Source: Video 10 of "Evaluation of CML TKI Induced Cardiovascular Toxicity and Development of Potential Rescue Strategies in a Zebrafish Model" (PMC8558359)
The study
The authors treat living zebrafish embryos with tyrosine kinase inhibitors used or developed for chronic myeloid leukaemia, and examine body shape, blood vessels and blood circulation. They also add blood-pressure drugs together with an inhibitor to test whether these change its effects.

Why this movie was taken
It is one of a set of live movies made to check circulation in embryos given ponatinib together with different blood-pressure drugs. According to the label in the frame, this embryo received ponatinib (3 µM) plus benazepril (30 µM), an angiotensin-converting enzyme inhibitor. Drugs were given from 2 to 4 days post fertilization and embryos were examined at 4 days. The study uses the Tg(kdrl:EGFP) line, but this appears to be a transmitted-light colour view with no fluorescence shown. Live videos were taken on a stereo zoom microscope. Single panel: a side view of part of the embryo's body. No clock or scale bar is printed, and the frame interval is not stated.

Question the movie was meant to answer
What is the state of blood circulation in the trunk of an embryo given both drugs?

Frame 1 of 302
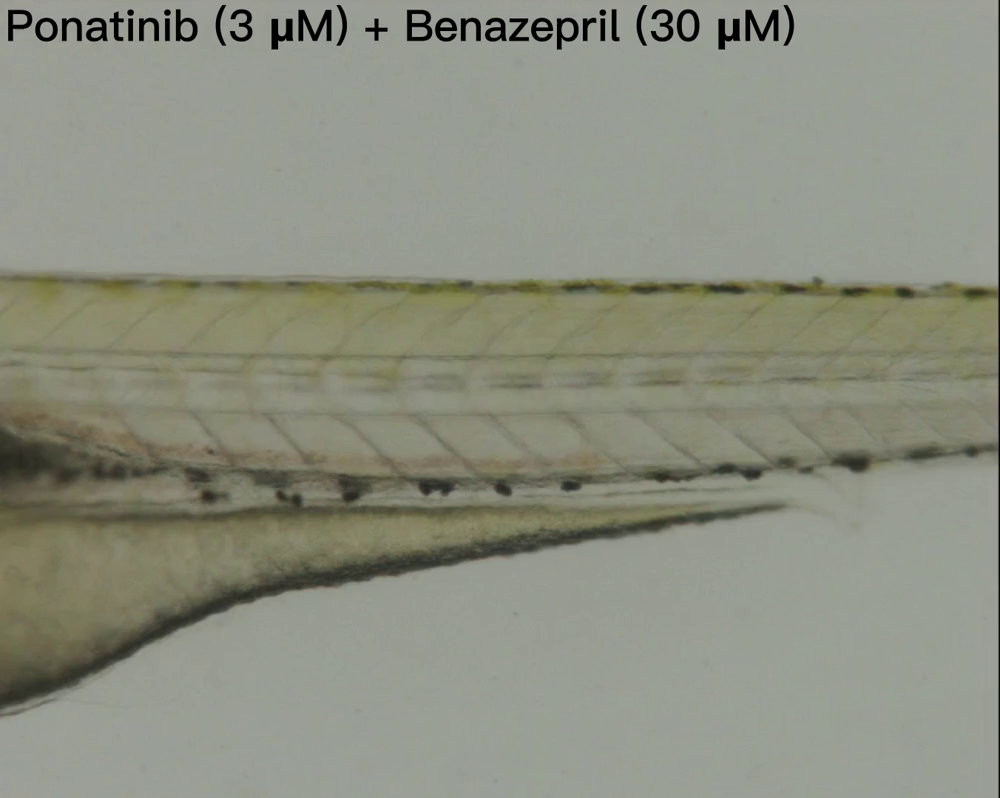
The trunk of a 4-day zebrafish embryo normally runs a simple closed circuit: the heart, out of view toward the head, drives blood tailward through the dorsal aorta under the notochord. Blood returns through the posterior cardinal vein just below it, while intersegmental vessels climb between the muscle segments. Haemoglobin in the red cells provides natural contrast, so moving cells report flow without a label.

Ponatinib inhibits BCR-ABL but also VEGF receptors and other kinases that endothelium and heart depend on, and it is known for vascular toxicity in patients. Benazepril blocks angiotensin II production, which would be expected to lower vascular tone. The movie asks whether blood circulates in the trunk with both drugs present.

The body axis itself looks well formed, with a straight notochord, regular chevron-shaped myotomes and melanophores along the ventral stripe. The yolk extension tapers to the vent but is still thick, perhaps because yolk is being used slowly. Red cells fill a grainy, haemoglobin-tinted band along the lower ventral muscle, where the cardinal vein should run. The band does not continue to the tail: it stops abruptly about three segments before the vent, and a faint tint rises from its end toward the aorta. That could mean a vessel joining aorta to vein, or merely pooled blood; the cells' movement will decide.

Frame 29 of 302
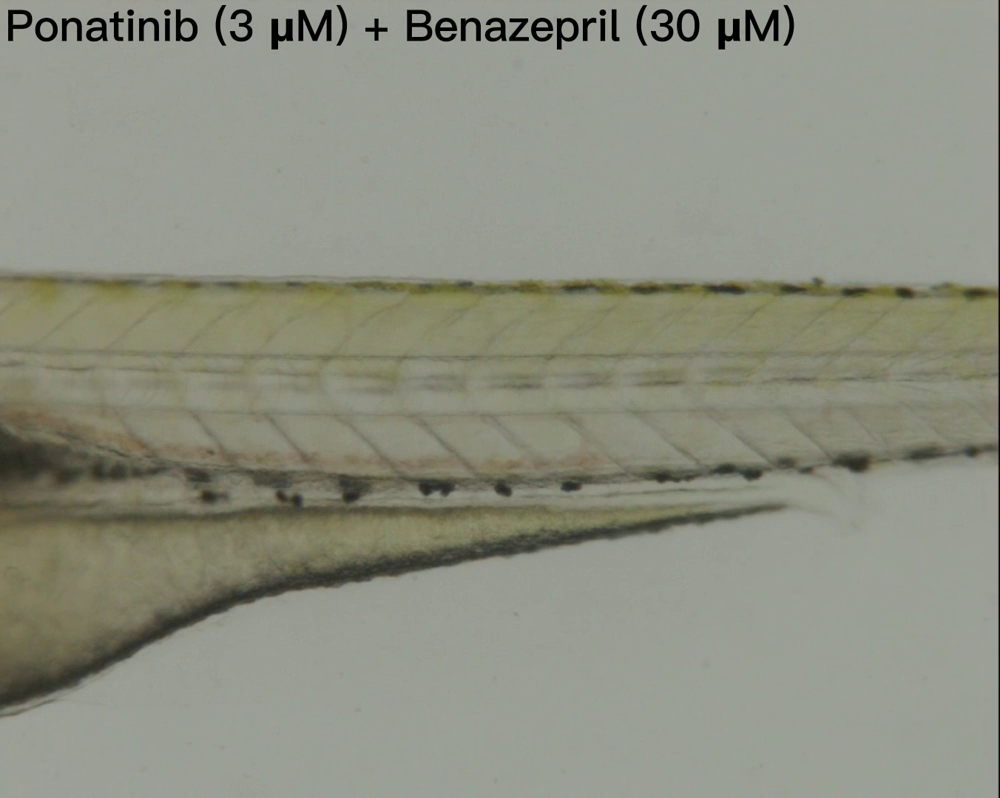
Blood is circulating in this trunk, slowly. Red cells in the cardinal vein creep headward together, advancing only about a tenth of a muscle segment over the interval, while the melanophores and myotome boundaries beside them hold their places. The patches in the haemoglobin band keep their order as they advance, so this is directed return flow rather than rocking of pooled cells or twitching of the body.

A sparser stream runs the opposite way directly under the notochord, where the aorta lies. Its faint cells or gaps move tailward, several times faster than the blood in the vein. Opposite directions in the two vessels are what a beating heart and an open circuit would produce. The wider, fuller vein probably carries the same flow at a lower speed.

One dark speck beside the band, near the yolk, does not move while the blood passes it, so it is probably pigment or a stuck cell. No movement appears in either vessel tailward of the place where the venous band stops.

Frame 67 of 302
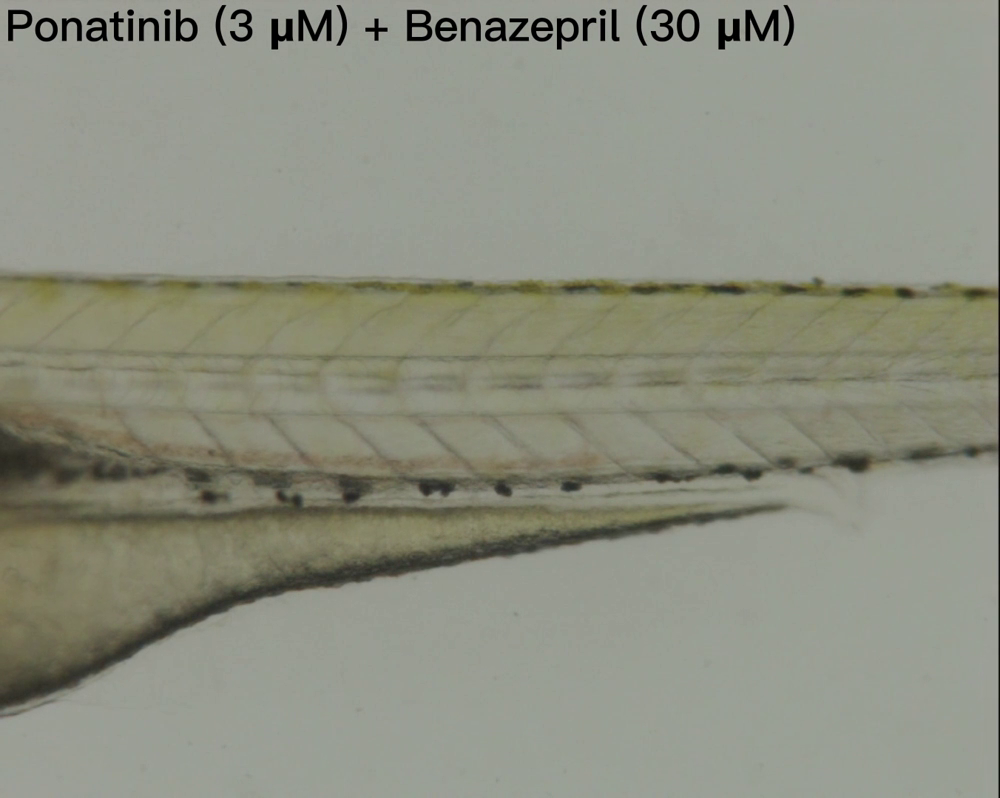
The trunk keeps up a slow, steady circulation. Red cells in the cardinal vein continue headward, covering roughly a sixth of a muscle segment in this interval, and denser clumps and paler gaps can be followed the whole way. The vein neither empties nor congests, so blood enters at its tailward end about as fast as it leaves toward the heart.

The aorta feeds this return. Faint cells or gaps under the notochord move tailward by more than half a segment over the same time, four to five times faster than the venous column. They can be traced as far as the level where the venous band ends, and none continues beyond it.

The dark speck near the yolk has stayed fixed against the neighbouring myotome boundary while blood flows past, which makes pigment or a stuck cell more plausible than a circulating one. The muscle is still. The gut near the yolk changes shape only slowly, and such movement could not drive opposite flows in aorta and vein.

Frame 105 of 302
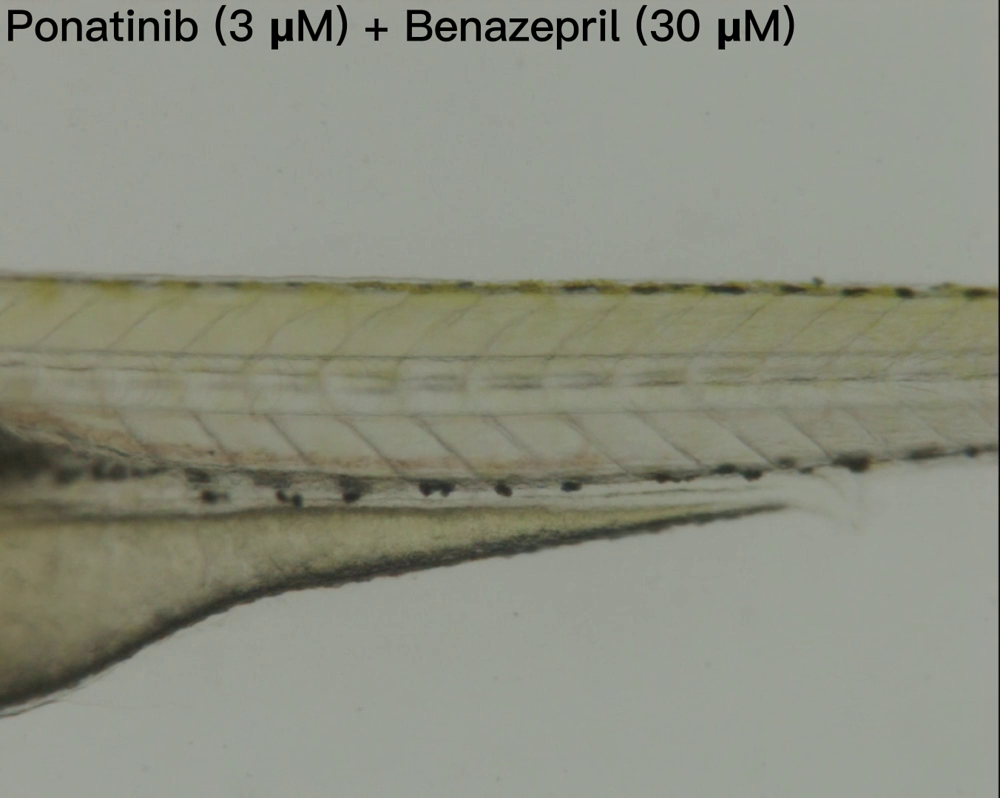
Blood is now seen to cross from artery to vein well ahead of the tail. A cell or plasma gap travelling tailward in the aorta reaches the level where the venous band begins, turns ventrally, and passes down a short connecting vessel toward the vein about three segments before the vent. Blood on the other side of the junction moves headward. The trunk therefore runs a shortened loop, with this link doing the work that vessels farther down the tail normally do.

The venous column advances through this interval a little faster than a sixth of a segment, slowly and as one body, and its width does not change. Constant width gives no sign of dilation or narrowing. Any benazepril effect on tone would probably have been established during the two days of treatment, and this embryo alone cannot reveal it. The dark speck remains fixed beside its myotome boundary as blood passes.

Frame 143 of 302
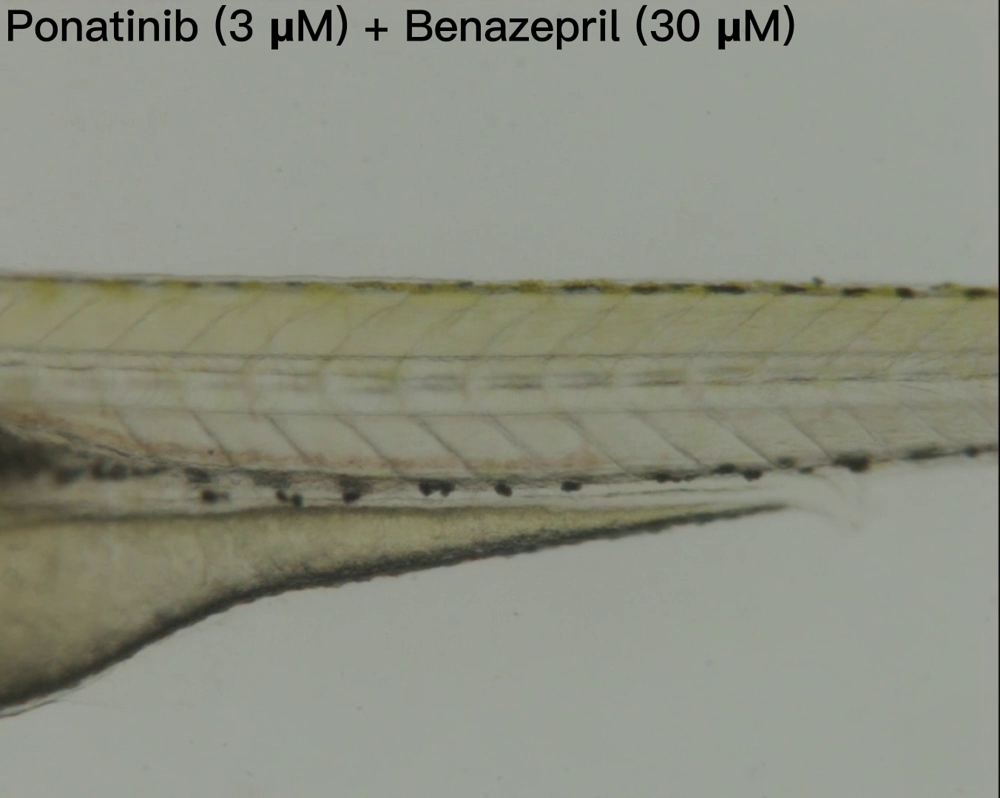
The shortened circuit runs on unchanged. The grainy band along the lower ventral muscle behaves as the posterior cardinal vein, because its red cells move headward, while the sparser stream close under the notochord moves tailward and is the dorsal aorta. The aortic stream is hard to see in any single view because it holds few red cells; its motion gives it away.

Tailward of the connecting vessel the trunk looks unperfused. A faint haemoglobin tint remains in places along the line of the aorta there, but nothing in it moves, and the vein's course carries no tinted column. Red cells left standing in an aortic segment beyond the shunt would look like this, though a very sparse flow could escape notice. Probably the connecting vessel offers the easier path, or the vessels beyond it are narrowed or blocked; the movie cannot tell which came first. The dark speck still holds its place.

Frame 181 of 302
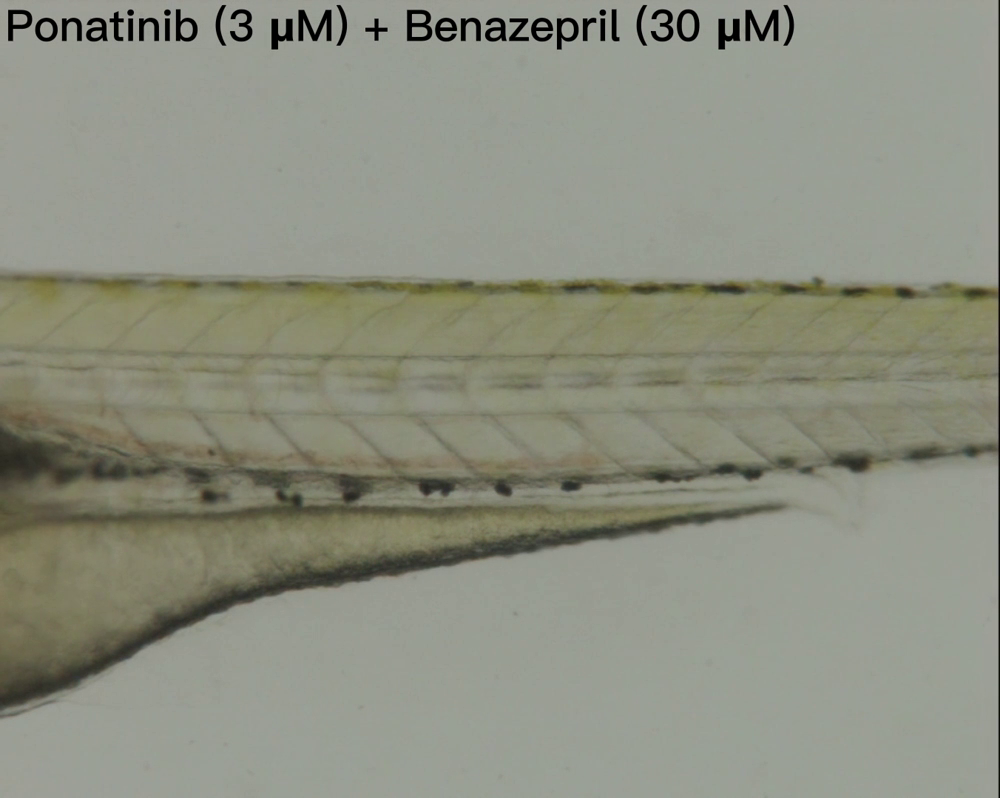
Slow circulation continues, and more blood takes the short cut. Another cell or gap enters the connecting vessel from the aorta and moves down it toward the vein. The venous column keeps creeping headward, about a seventh of a segment in this interval, and holds its haemoglobin tint along its whole length, so it is not draining.

A second, smaller route also carries blood. In the vein-rich part of the trunk nearer the yolk, a faint cell or gap leaves the level of the aorta and starts down along a segmental vessel toward the vein. Only one such passage is clear, so flow in these side branches is sparse.

A clot growing in the vein would probably make red cells accumulate on its tailward side, and a leak would probably spread haemoglobin colour into the muscle. Neither appears, so there is no sign of progressive blockage or bleeding in the moving part of the circuit. The dark speck remains fixed beside its myotome boundary.

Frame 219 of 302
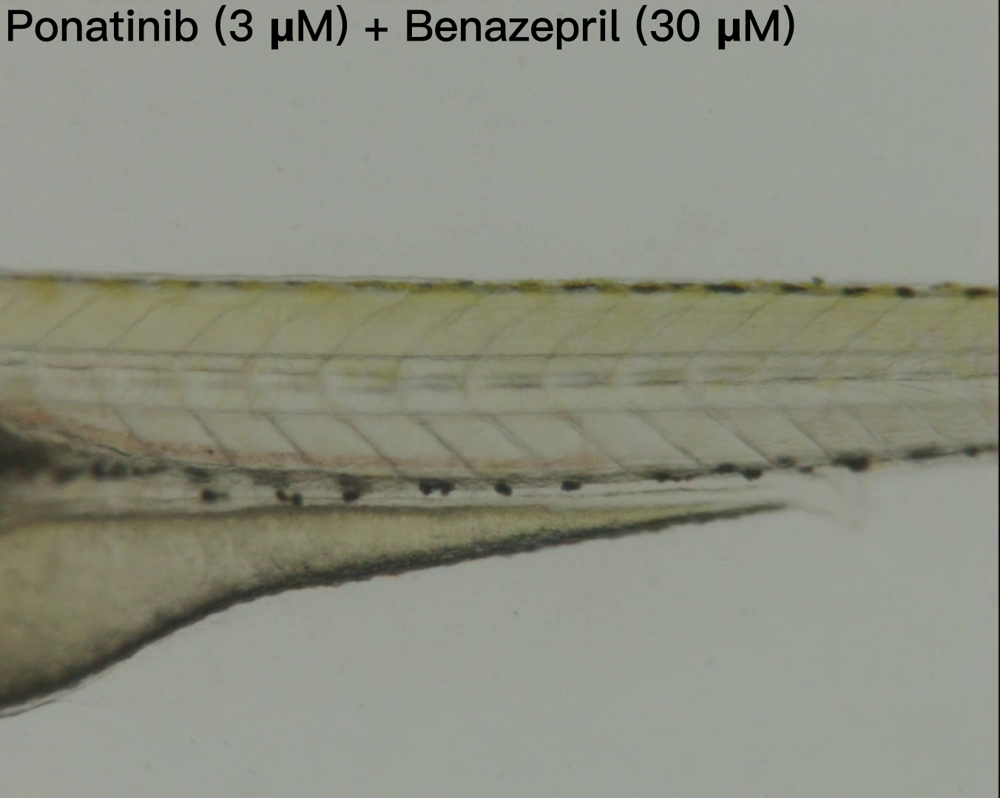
The trunk still circulates slowly through its shortened loop. The venous column moves headward at much the same pace, and in the middle of the trunk one aortic cell or gap can be followed tailward over about half a segment or more.

The intersegmental vessels offer a further test, because they are narrow enough that red cells usually pass through them nearly in single file. One faint cell or gap moves down a segmental path nearer the yolk and approaches the vein, so this branch is open. Along the other lines between myotomes only weak, intermittent change appears, and none tailward of the connecting vessel. Sparse perfusion of these small branches would be plausible under a VEGF-receptor inhibitor, but single cells are close to the limit of what this magnification resolves. The straight notochord and clear, undistorted muscle show no visible swelling or tissue breakdown over this interval.

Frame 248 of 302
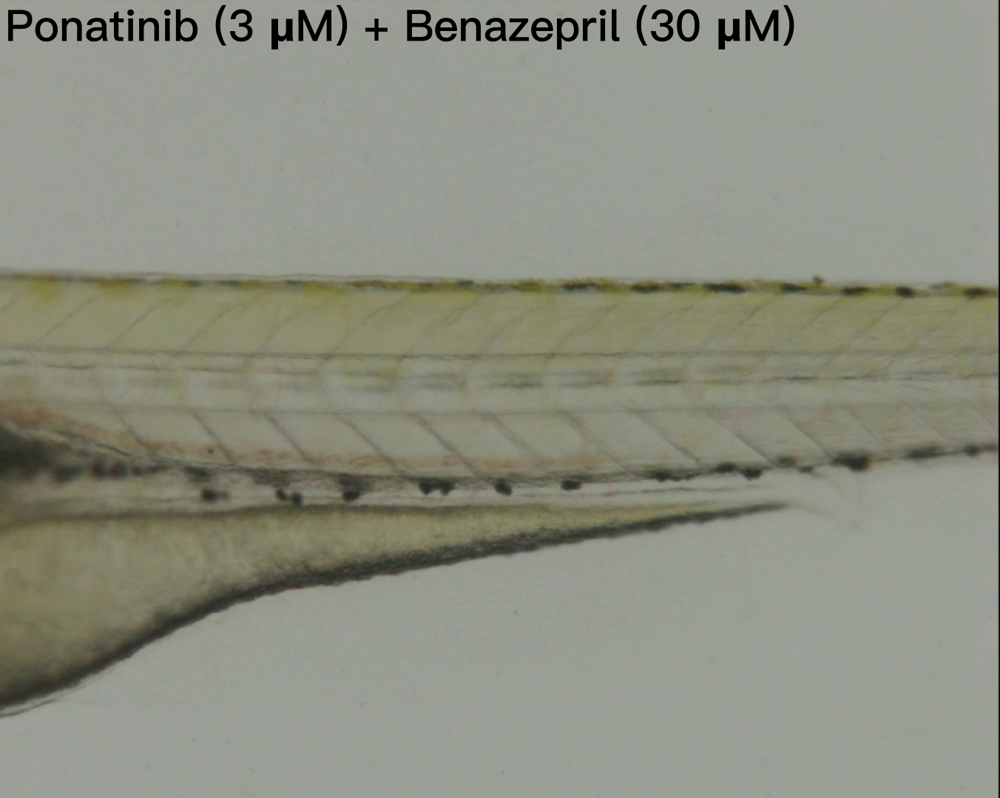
Slow flow persists in both directions: red cells in the cardinal vein creep headward and the sparse aortic stream runs tailward to the connecting vessel. The venous column covers about an eighth of a segment in this interval.

The driving heartbeat is out of view and leaves no clear trace here. The venous column glides without an evident regular surge, and muscle and pigment cells beside it show no repeated jog, apart from a slow drift of the whole body. Weak pumping would fit, and so would a pulse damped before it reaches the vein or blurred by the recording. Directed flow in opposite directions through artery and vein still makes a working heart by far the likeliest driver. Nearer the yolk the gut changes shape gradually, too slowly to look like the source of the flow.

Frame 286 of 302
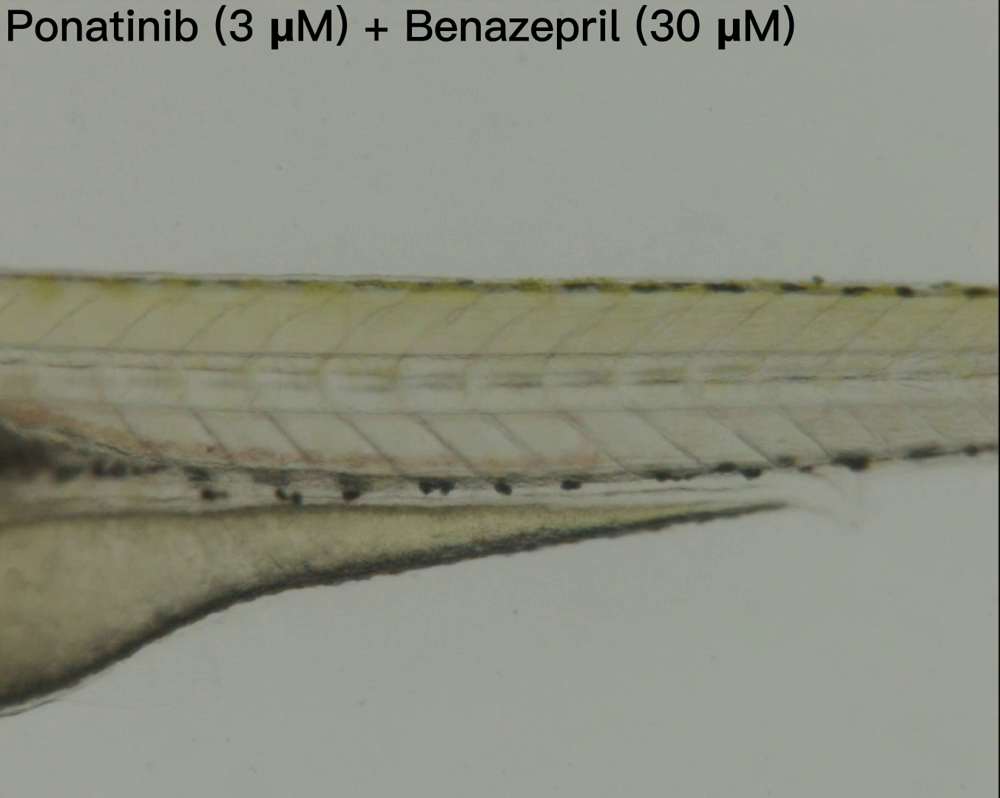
The shortened circuit still carries blood as the movie nears its end. Another cell or gap leaves the aorta and passes down the connecting vessel, and the venous column moves headward about a fifth of a segment, perhaps slightly faster than before. The dark speck stays fixed beside its myotome boundary.

The abrupt end of the venous band now has an explanation. The cardinal vein normally receives its blood from the tail, but here it fills from the aorta through the connecting vessel about three segments before the vent. Blood that takes this path never reaches the tail. Pigment hiding a flowing vein is unlikely, because flow and tint stop together at the junction, in clear muscle. An intersegmental vein carrying most of the returning blood is a likely identity for the link, but vessel walls cannot be seen in this view. The retained loop means the trunk near the yolk is supplied, while the tail end of the trunk is probably starved of red cells.

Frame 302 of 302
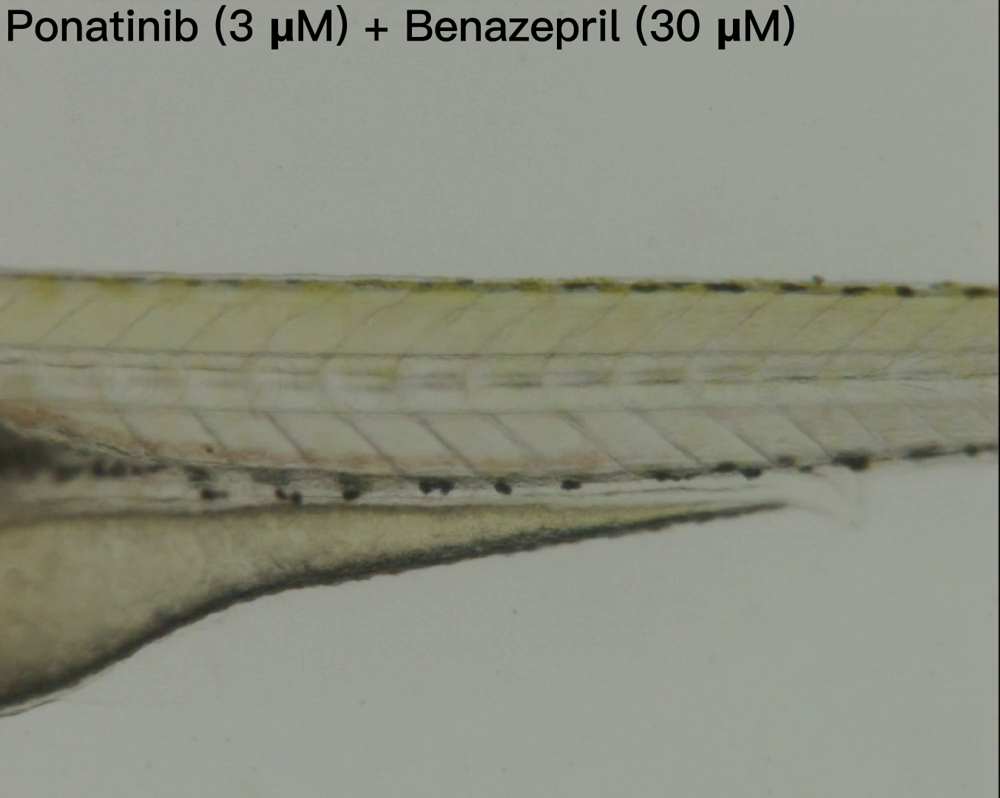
The trunk ends the movie with slow but continuing circulation. In these last moments the venous column still creeps headward, by only about a tenth of a segment, and the sparse aortic stream still moves tailward. The venous pace is among the fastest of the movie, though the stretch is short and the difference small.

Flow remains confined to the loop that turns back about three segments before the vent, and the vessels' course beyond it stays without visible movement. The dark speck keeps its place beside the myotome boundary while blood passes. Ponatinib's action on endothelium or heart would be a reasonable cause of such slow, shortened flow, but the movie shows only the flow. The muscle and notochord remain intact, so the poor supply has not visibly disrupted the trunk. With both drugs present the circulation is reduced and incomplete, neither stopped nor normal; whether benazepril preserved what remains cannot be judged from this embryo alone.

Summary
The heart normally drives red cells tailward through the dorsal aorta; they return through the posterior cardinal vein, with intersegmental vessels linking the two. Haemoglobin makes the cells visible without a label. From frame 1 to frame 302 (frame interval not stated), this embryo kept up a slow, shortened version of that circuit. Red cells filled the cardinal vein and crept headward as one column, needing roughly 170 to 270 frames to pass one muscle segment. A sparser aortic stream ran tailward under the notochord, four to five times faster. About three segments before the vent, blood turned down a short connecting vessel from aorta to vein; cells or gaps made this turn around frames 65 to 105, 150 to 200 and 245 to 290. Tailward of it no movement was detected, and only a faint, still tint lay along the aorta's line. The vein neither drained nor widened, and its tint near the yolk rose only slightly. A dark speck near the yolk stayed fixed as blood passed it. Notochord, muscle and pigment cells remained intact, without visible bleeding or swelling. Ponatinib could weaken flow through endothelial or cardiac kinases, and benazepril might alter vascular tone, but neither action is visible here.

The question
The movie answers it for this embryo: the trunk circulates, but slowly and incompletely. Opposite flow in aorta and vein shows a working circuit, and its early turn leaves the end of the trunk apparently unperfused. In the same study's untreated (DMSO) movie, flow fills both vessels past the vent and venous blood moves more than ten times faster per frame. In its ponatinib-only movie the same examination finds no directed flow, and none with ponatinib plus macitentan; with ponatinib plus azilsartan, flow is brisk and reaches past the vent. Benazepril may therefore have preserved partial flow, but each condition is one embryo and embryos vary, so rescue is not shown. Other work found that ponatinib slows blood flow in zebrafish larvae from 1 ppm and stops it at 2 ppm [PMC9570146], a range that includes 3 µM (about 1.6 ppm).

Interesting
First, blood short-circuits from aorta to vein before reaching the tail. The link could be an intersegmental vein enlarged by taking the flow, an abnormal arteriovenous connection, or the last open path after vessels farther back closed. Confidence is high in the loop, low in its origin. Imaging kdrl:EGFP vessels with gata1:DsRed red cells from 2 to 4 days would show whether the tail lost flow before or after the link formed.

Second, the yolk extension is thicker than in the DMSO embryo, and the ponatinib-only embryo, without flow, also has a thick one, whereas the azilsartan embryo, with brisk flow, has a thin one. Poor circulation might slow lipid use, but drug toxicity or normal variation is possible. Confidence is low with single embryos. Yolk area and Oil Red O staining across doses and untreated siblings would test it.

Third, the dark speck near the yolk never moves although blood flows past. It is most likely pigment, less likely a stuck red cell or small clot. Confidence is high that it is stationary, low in its identity. Higher magnification, o-dianisidine staining for haemoglobin, and a thrombocyte reporter such as cd41:GFP in embryos without kdrl:EGFP would distinguish these.

